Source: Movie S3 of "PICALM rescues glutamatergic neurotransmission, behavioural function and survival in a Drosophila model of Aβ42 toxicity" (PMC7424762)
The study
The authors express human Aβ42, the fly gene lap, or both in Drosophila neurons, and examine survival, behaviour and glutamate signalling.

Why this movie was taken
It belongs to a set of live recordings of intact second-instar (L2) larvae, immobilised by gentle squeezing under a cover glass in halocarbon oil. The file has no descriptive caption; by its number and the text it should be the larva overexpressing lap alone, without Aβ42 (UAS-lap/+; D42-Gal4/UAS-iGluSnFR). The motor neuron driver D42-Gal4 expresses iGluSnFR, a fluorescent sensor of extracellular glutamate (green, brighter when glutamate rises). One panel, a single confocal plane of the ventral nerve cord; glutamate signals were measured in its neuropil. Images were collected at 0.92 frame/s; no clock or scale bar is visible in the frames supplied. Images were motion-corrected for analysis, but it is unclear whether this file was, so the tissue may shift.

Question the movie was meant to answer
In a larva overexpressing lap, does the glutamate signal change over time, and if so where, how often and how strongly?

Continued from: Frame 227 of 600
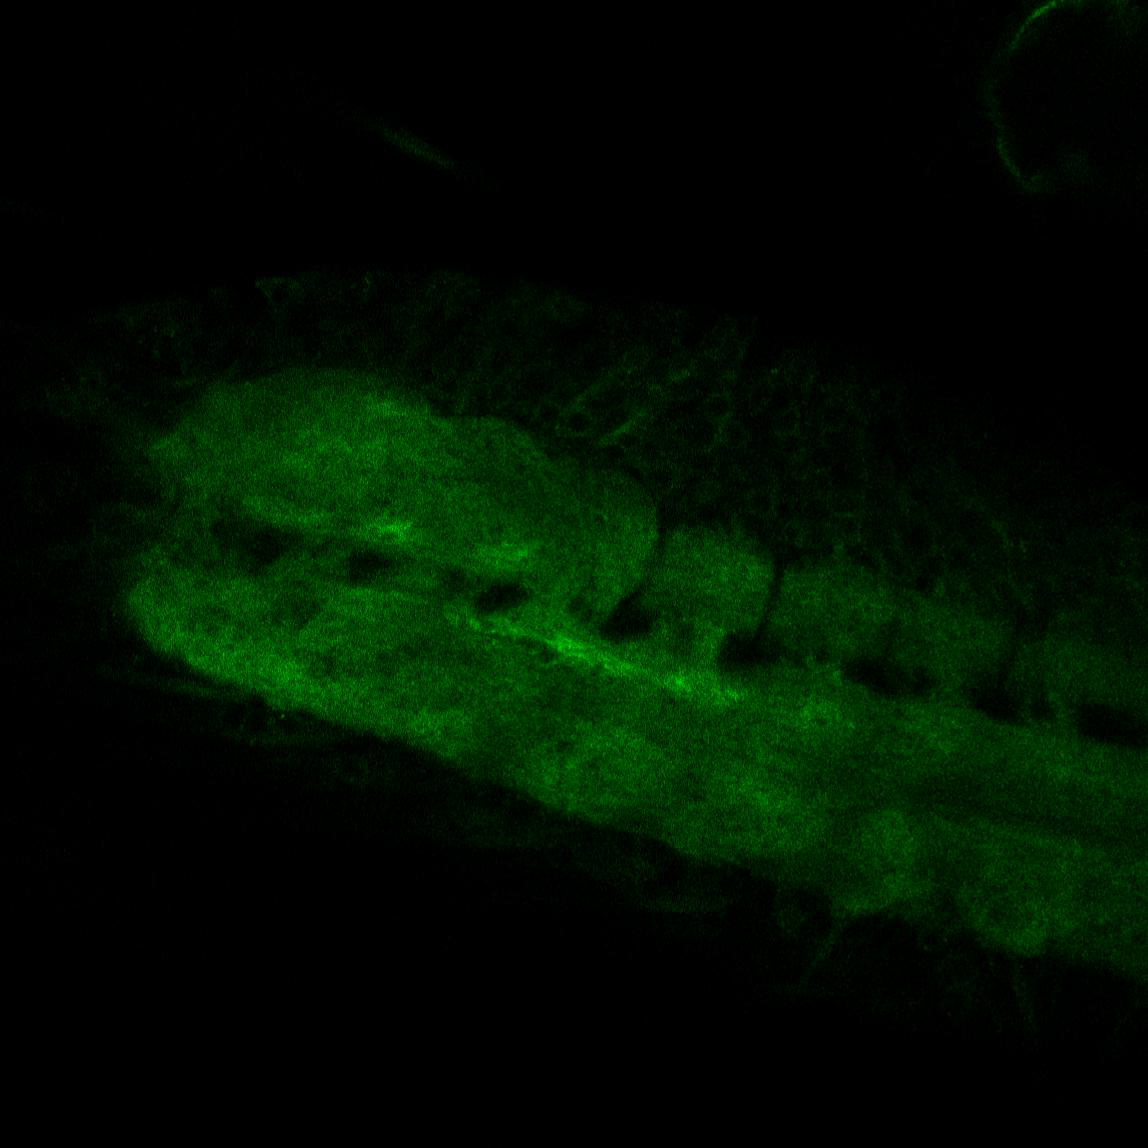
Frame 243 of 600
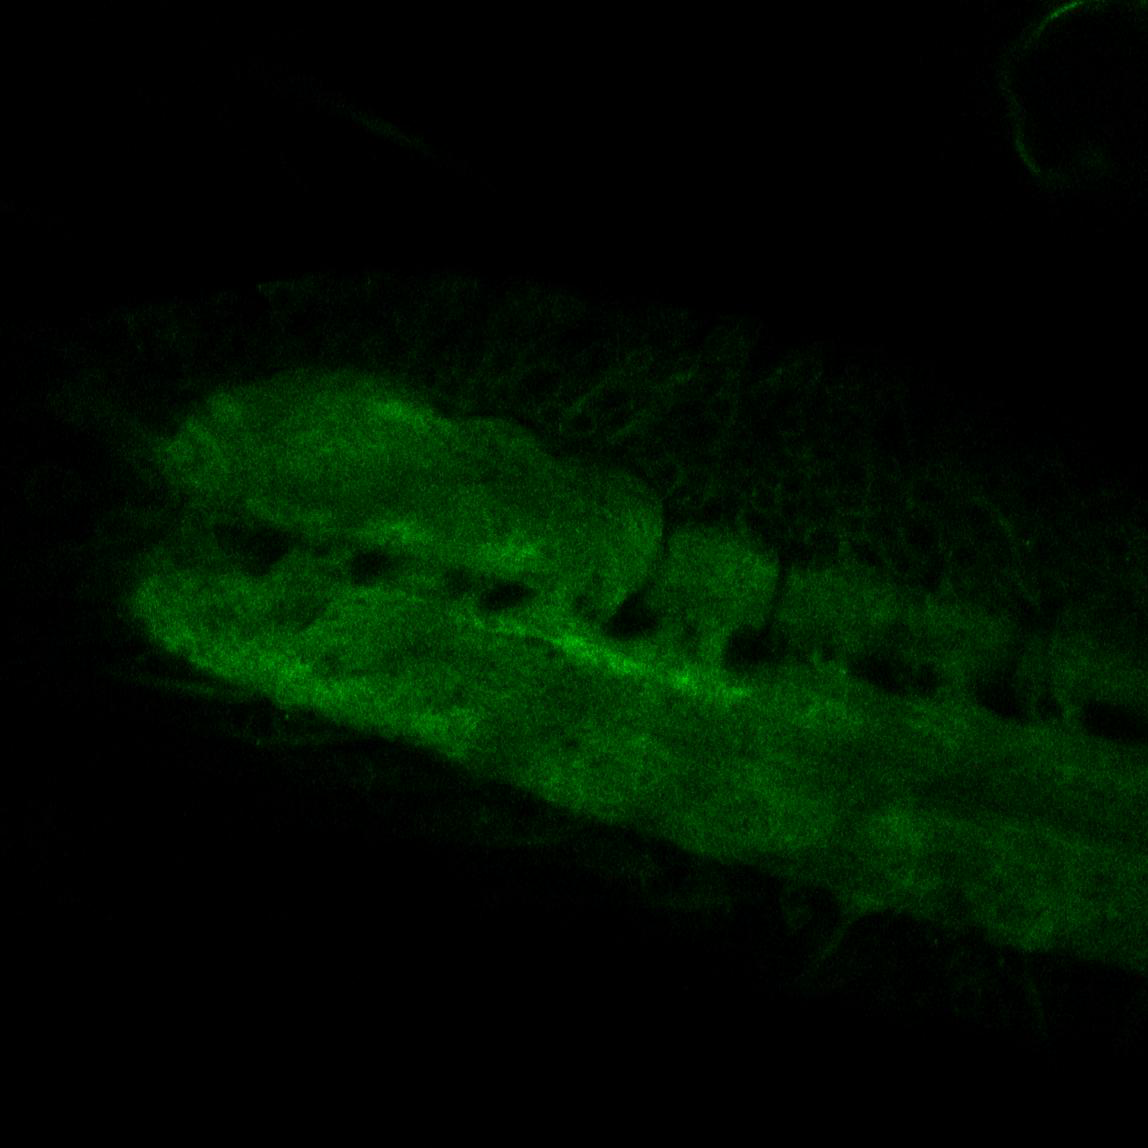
Glutamate probably begins to rise again around the D42 neurites at the cord's posterior end. After about 14 s without a clear surge or wave, several lateral neuropil patches near the tip brighten together within the last three seconds. They appear in both halves, while more anterior segments do not brighten with them. The midline gaps barely move at this step and the midline fibre does not brighten, so a shift of plane or a general change in signal is a weaker explanation, though a slight tilt remains possible.

One patch reappears where a similar one had faded soon after the start of this interval, so the earlier note may have dismissed those patches too firmly: they could have been a brief release event or neurites leaving the plane. Posterior interneurons on both sides may be firing together, as they might at the start of a forward wave. Spread into anterior segments would support that; none is visible yet.

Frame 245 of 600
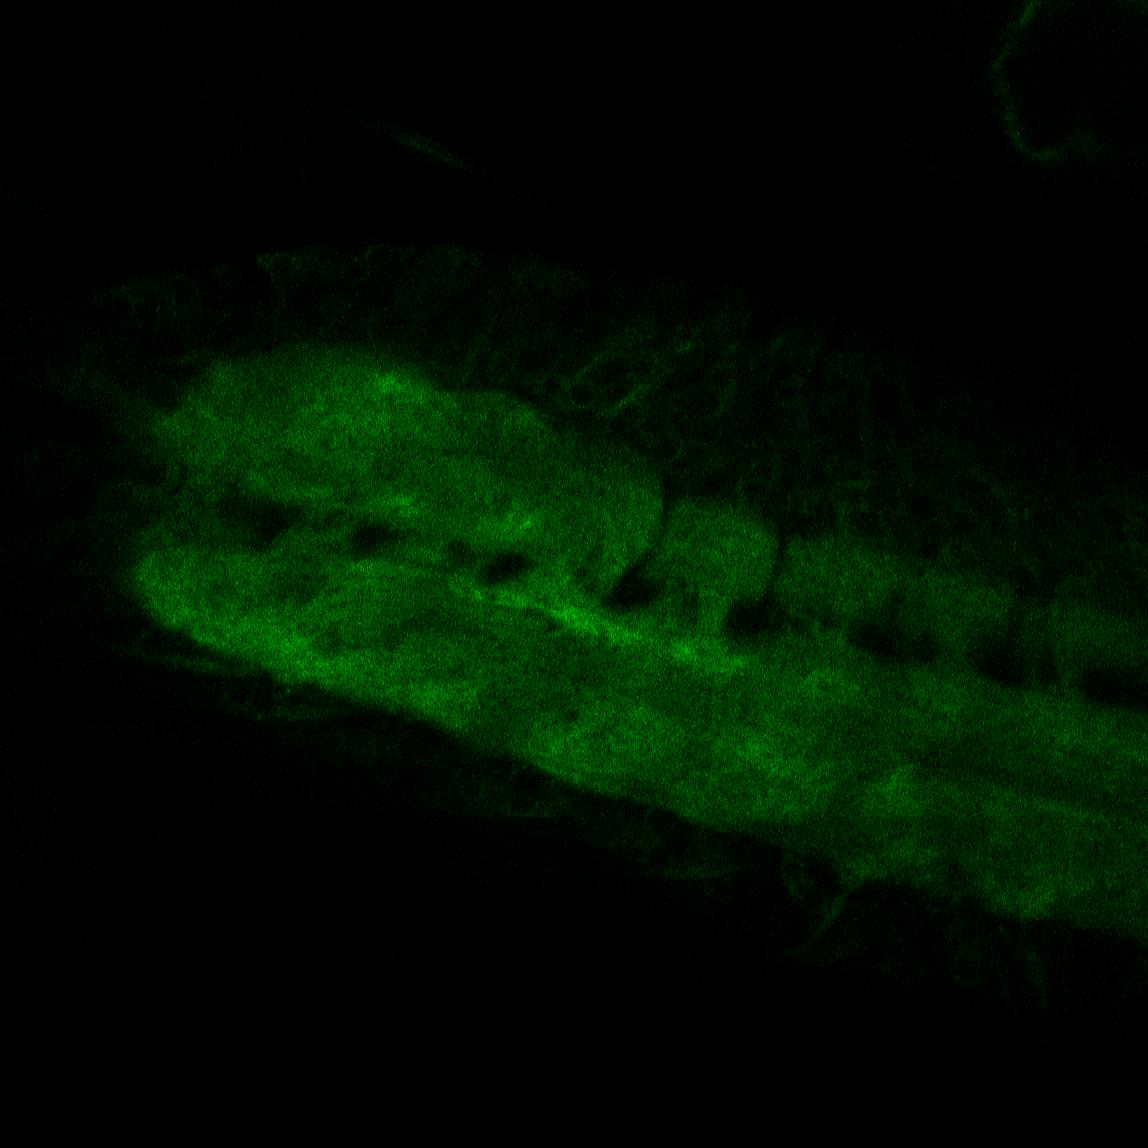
The posterior rise in glutamate probably outlasts its first few seconds, and the larva now moves its cord. Lateral patches near the tip stay bright in both halves for these two seconds, although the smallest ones at the very tip of one half soften. The next segments forward look at most slightly brighter in one half, too little to call a spreading wave while the tissue moves.

The midline gaps and neuropil edges slide sideways together by nearly the same amount, mostly in the first second. The strand outside moves another way, so muscle or gut is probably pushing the whole cord. Neurites and cortical outlines blur during the fast phase and partly sharpen as it slows, so that softening is motion, not glutamate loss.

The movement follows the posterior brightening within seconds, as in the earlier forward sequence. The same motor program could drive both, but two coincidences cannot show this, and movement has also occurred without any surge.

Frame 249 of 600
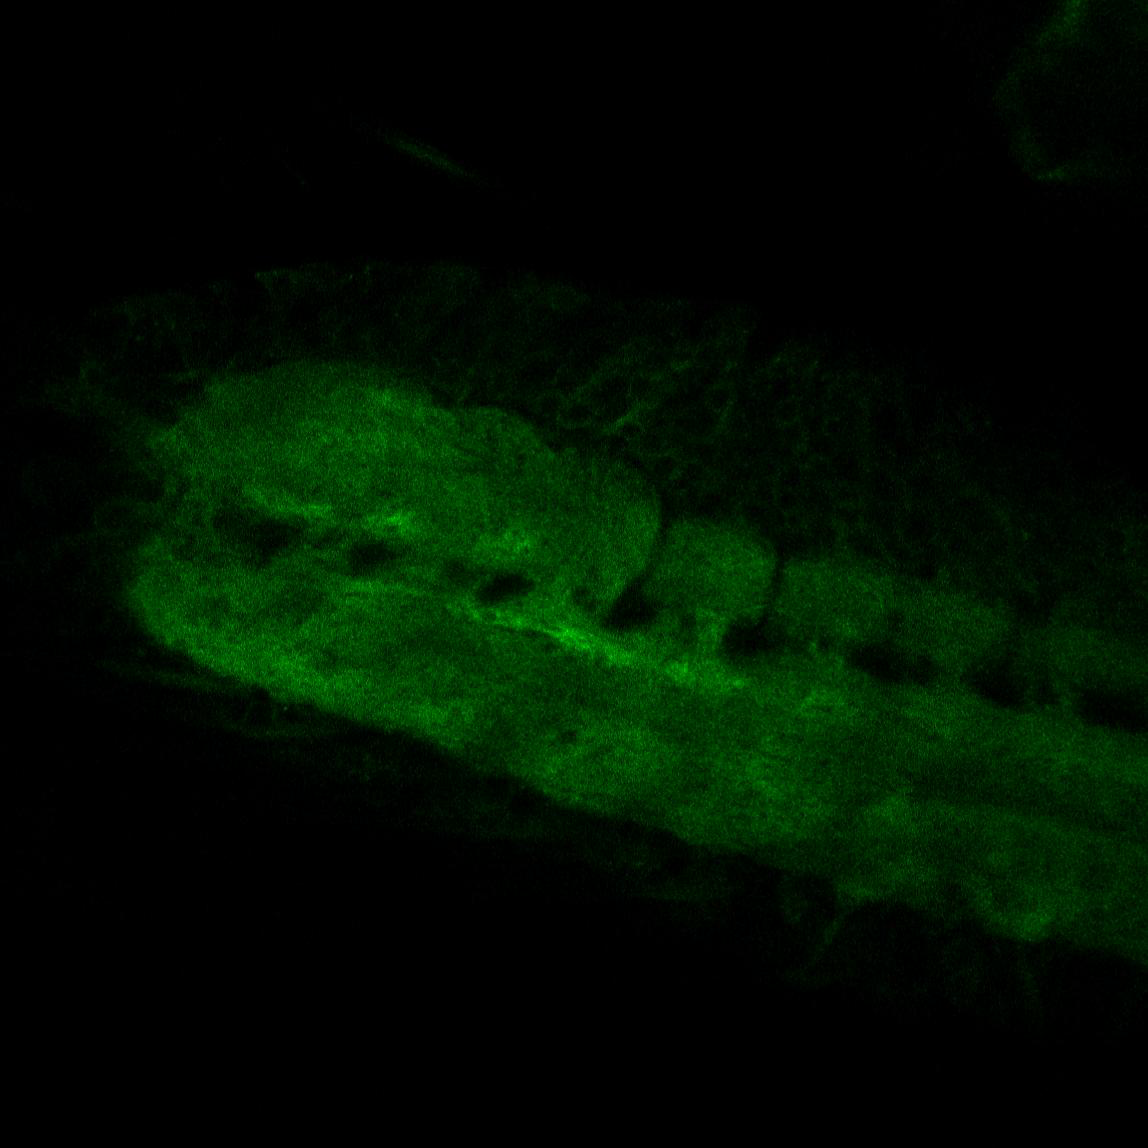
Glutamate near the posterior tip probably starts to fall back without a forward wave becoming visible. Over these four seconds the lateral patch in one half dims, while those in the other half persist for about three seconds and then soften. No more anterior segment takes over, so this episode looks more like a local posterior event than the start of a wave, and it gives no support to the spread suggested earlier. If it is real, glial uptake or the end of interneuron firing could have ended it, about six seconds after it began.

The larva moves again, however. Neurites and cortical outlines blur about halfway through, then the gaps and both neuropil edges slide sideways together while the strand outside follows less. The strip beside the gap nearest the tip sharpens afterwards, which fits neurites re-entering the plane. The same shift could have carried the lateral patches out of it, so the fall is less certain than the absence of clear spread.

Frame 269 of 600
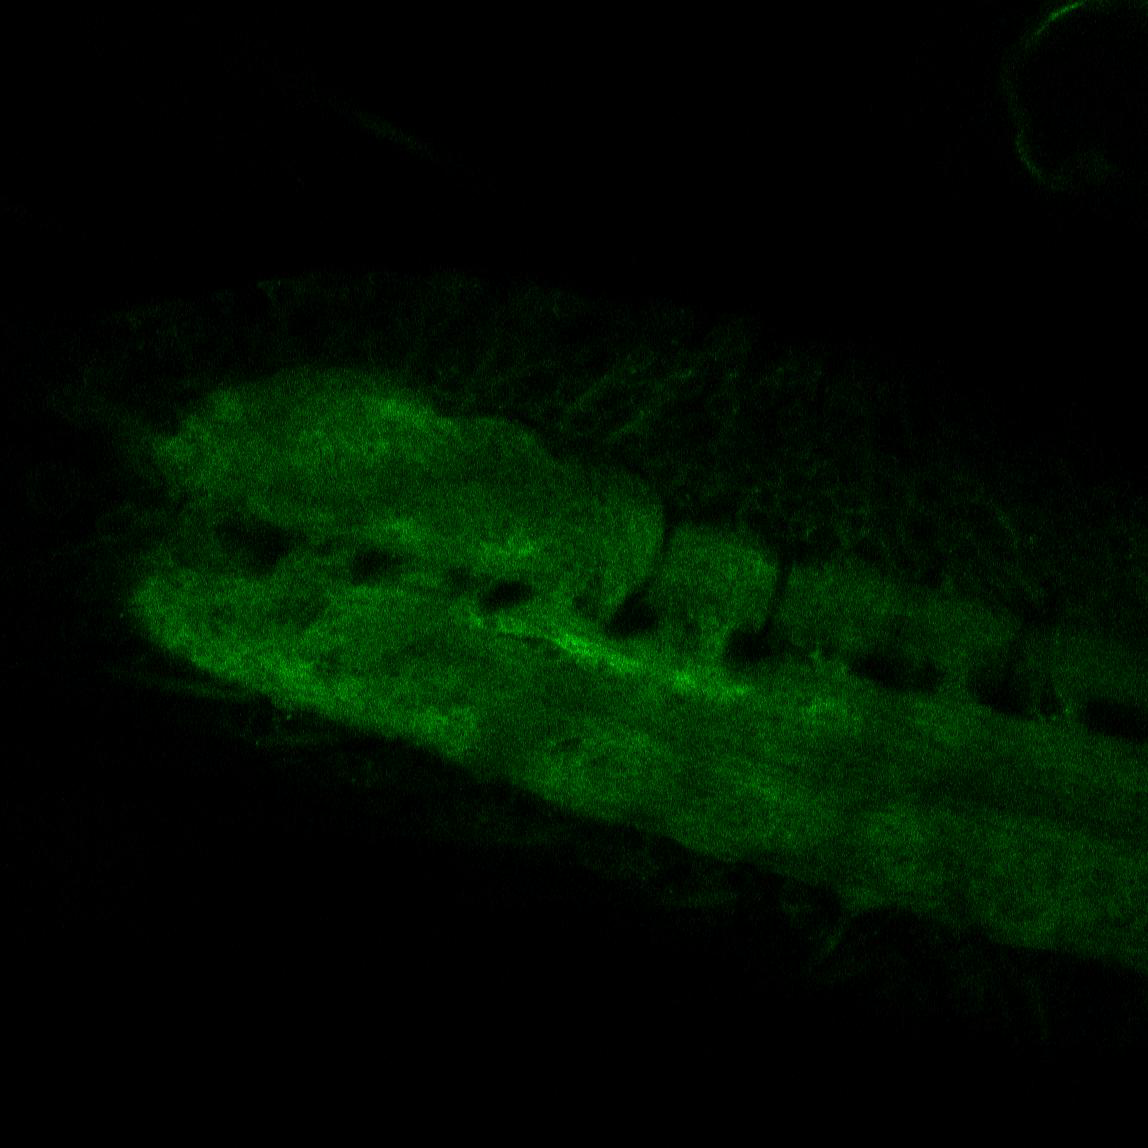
Glutamate around the D42 neurites at the posterior end probably rises again, about 28 s after the start of the previous rise. After some 18 s without a clear posterior surge, lateral neuropil patches near the tip brighten in both halves over the last three seconds or so, while middle segments stay close to their earlier level. Posterior interneurons on both sides may be firing together again.

A change of plane competes strongly with this reading. The midline gaps barely slide, but the strip beside the gap nearest the tip fades as the patches brighten, the reverse of what happened at the last note, and tissue outside the cord changes outline. A slight tilt could exchange one set of neurites for another.

Far forward, a lateral patch in one half stays bright for about seven seconds, then fades. I may have ruled out forward spread too firmly: this patch could be a late anterior stage of that episode, although no passage through middle segments is visible.

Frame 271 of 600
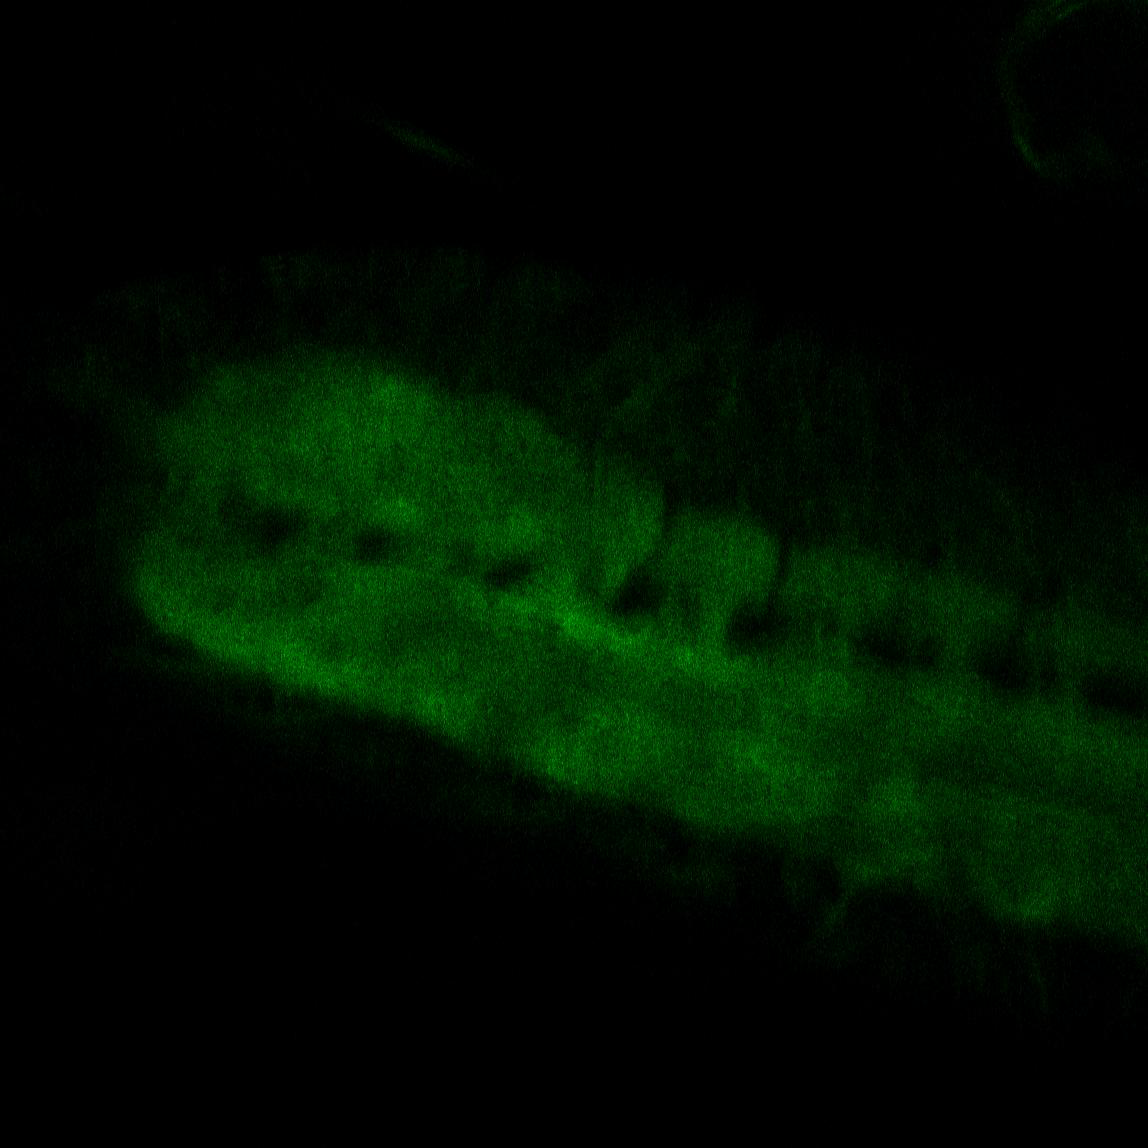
The larva moves its cord again within seconds of a probable posterior glutamate rise, as it did in the previous episode. Little moves during the first second, and lateral patches near the tip stay bright in both halves. In the next second the midline gaps and both neuropil edges slide sideways together, while the strand outside moves differently and brightens, so muscle or gut is probably pushing several tissues through the plane.

The midline fibre and cortical outlines smear at the same time, so their weakening is motion or defocus, not glutamate loss. The posterior lateral neuropil also drops to about its level before the rise. In the previous episode it stayed raised through a similar smear, so this small rise, only about 5%, may already be ending, although blur could hide what remains.

Far forward, a lateral edge patch looks brighter in one half, but it appears only as the tissue moves and no ordered spread leads to it. The repeated pairing makes a shared motor program more plausible, yet tilt could still contribute to the brightening.

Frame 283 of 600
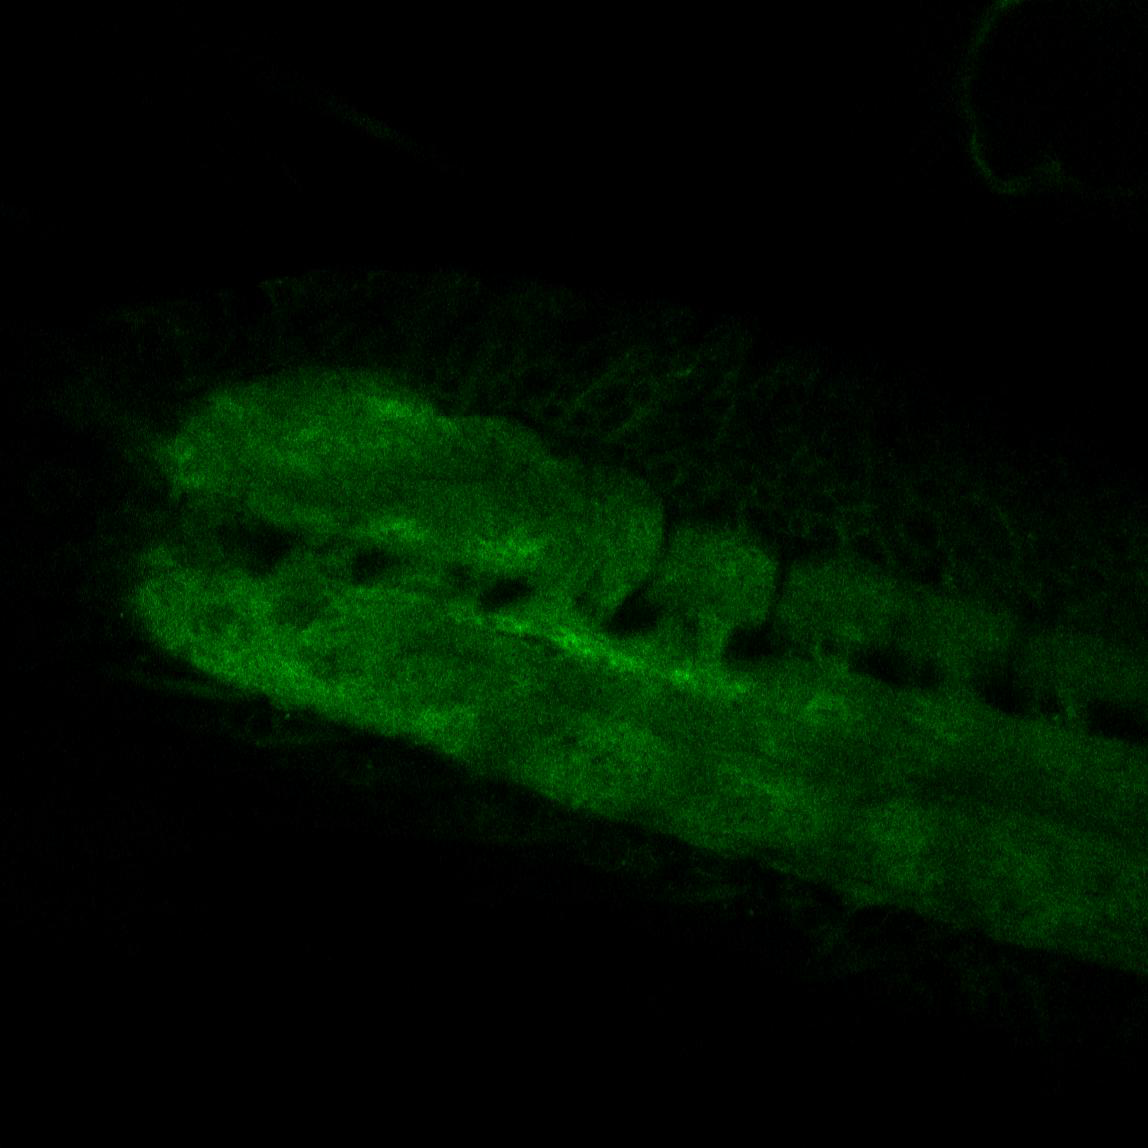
Glutamate probably rises again around the D42 neurites at the posterior end, within the last two seconds or so. The lateral edge of one half, the tip neuropil and the lateral strip of the other half brighten together, while middle segments do not clearly follow. The midline gaps and the neuropil edges hold still at this step, and the cortical outlines stay sharp, so release is a better explanation than in the last episode, although a small change of depth remains possible.

The larva's movement ends first: its neurites stay smeared for about two seconds, then sharpen as the cord settles slightly displaced. The posterior neuropil then looks dimmer and steady for several seconds, so the previous rise, if real, had probably subsided before this one.

Bilateral posterior interneurons may therefore fire in repeated bouts, here roughly 15 s after the last rise rather than 28 s, with glial uptake probably clearing glutamate between them. This onset comes while the cord is still, so displacement is not needed to produce it.

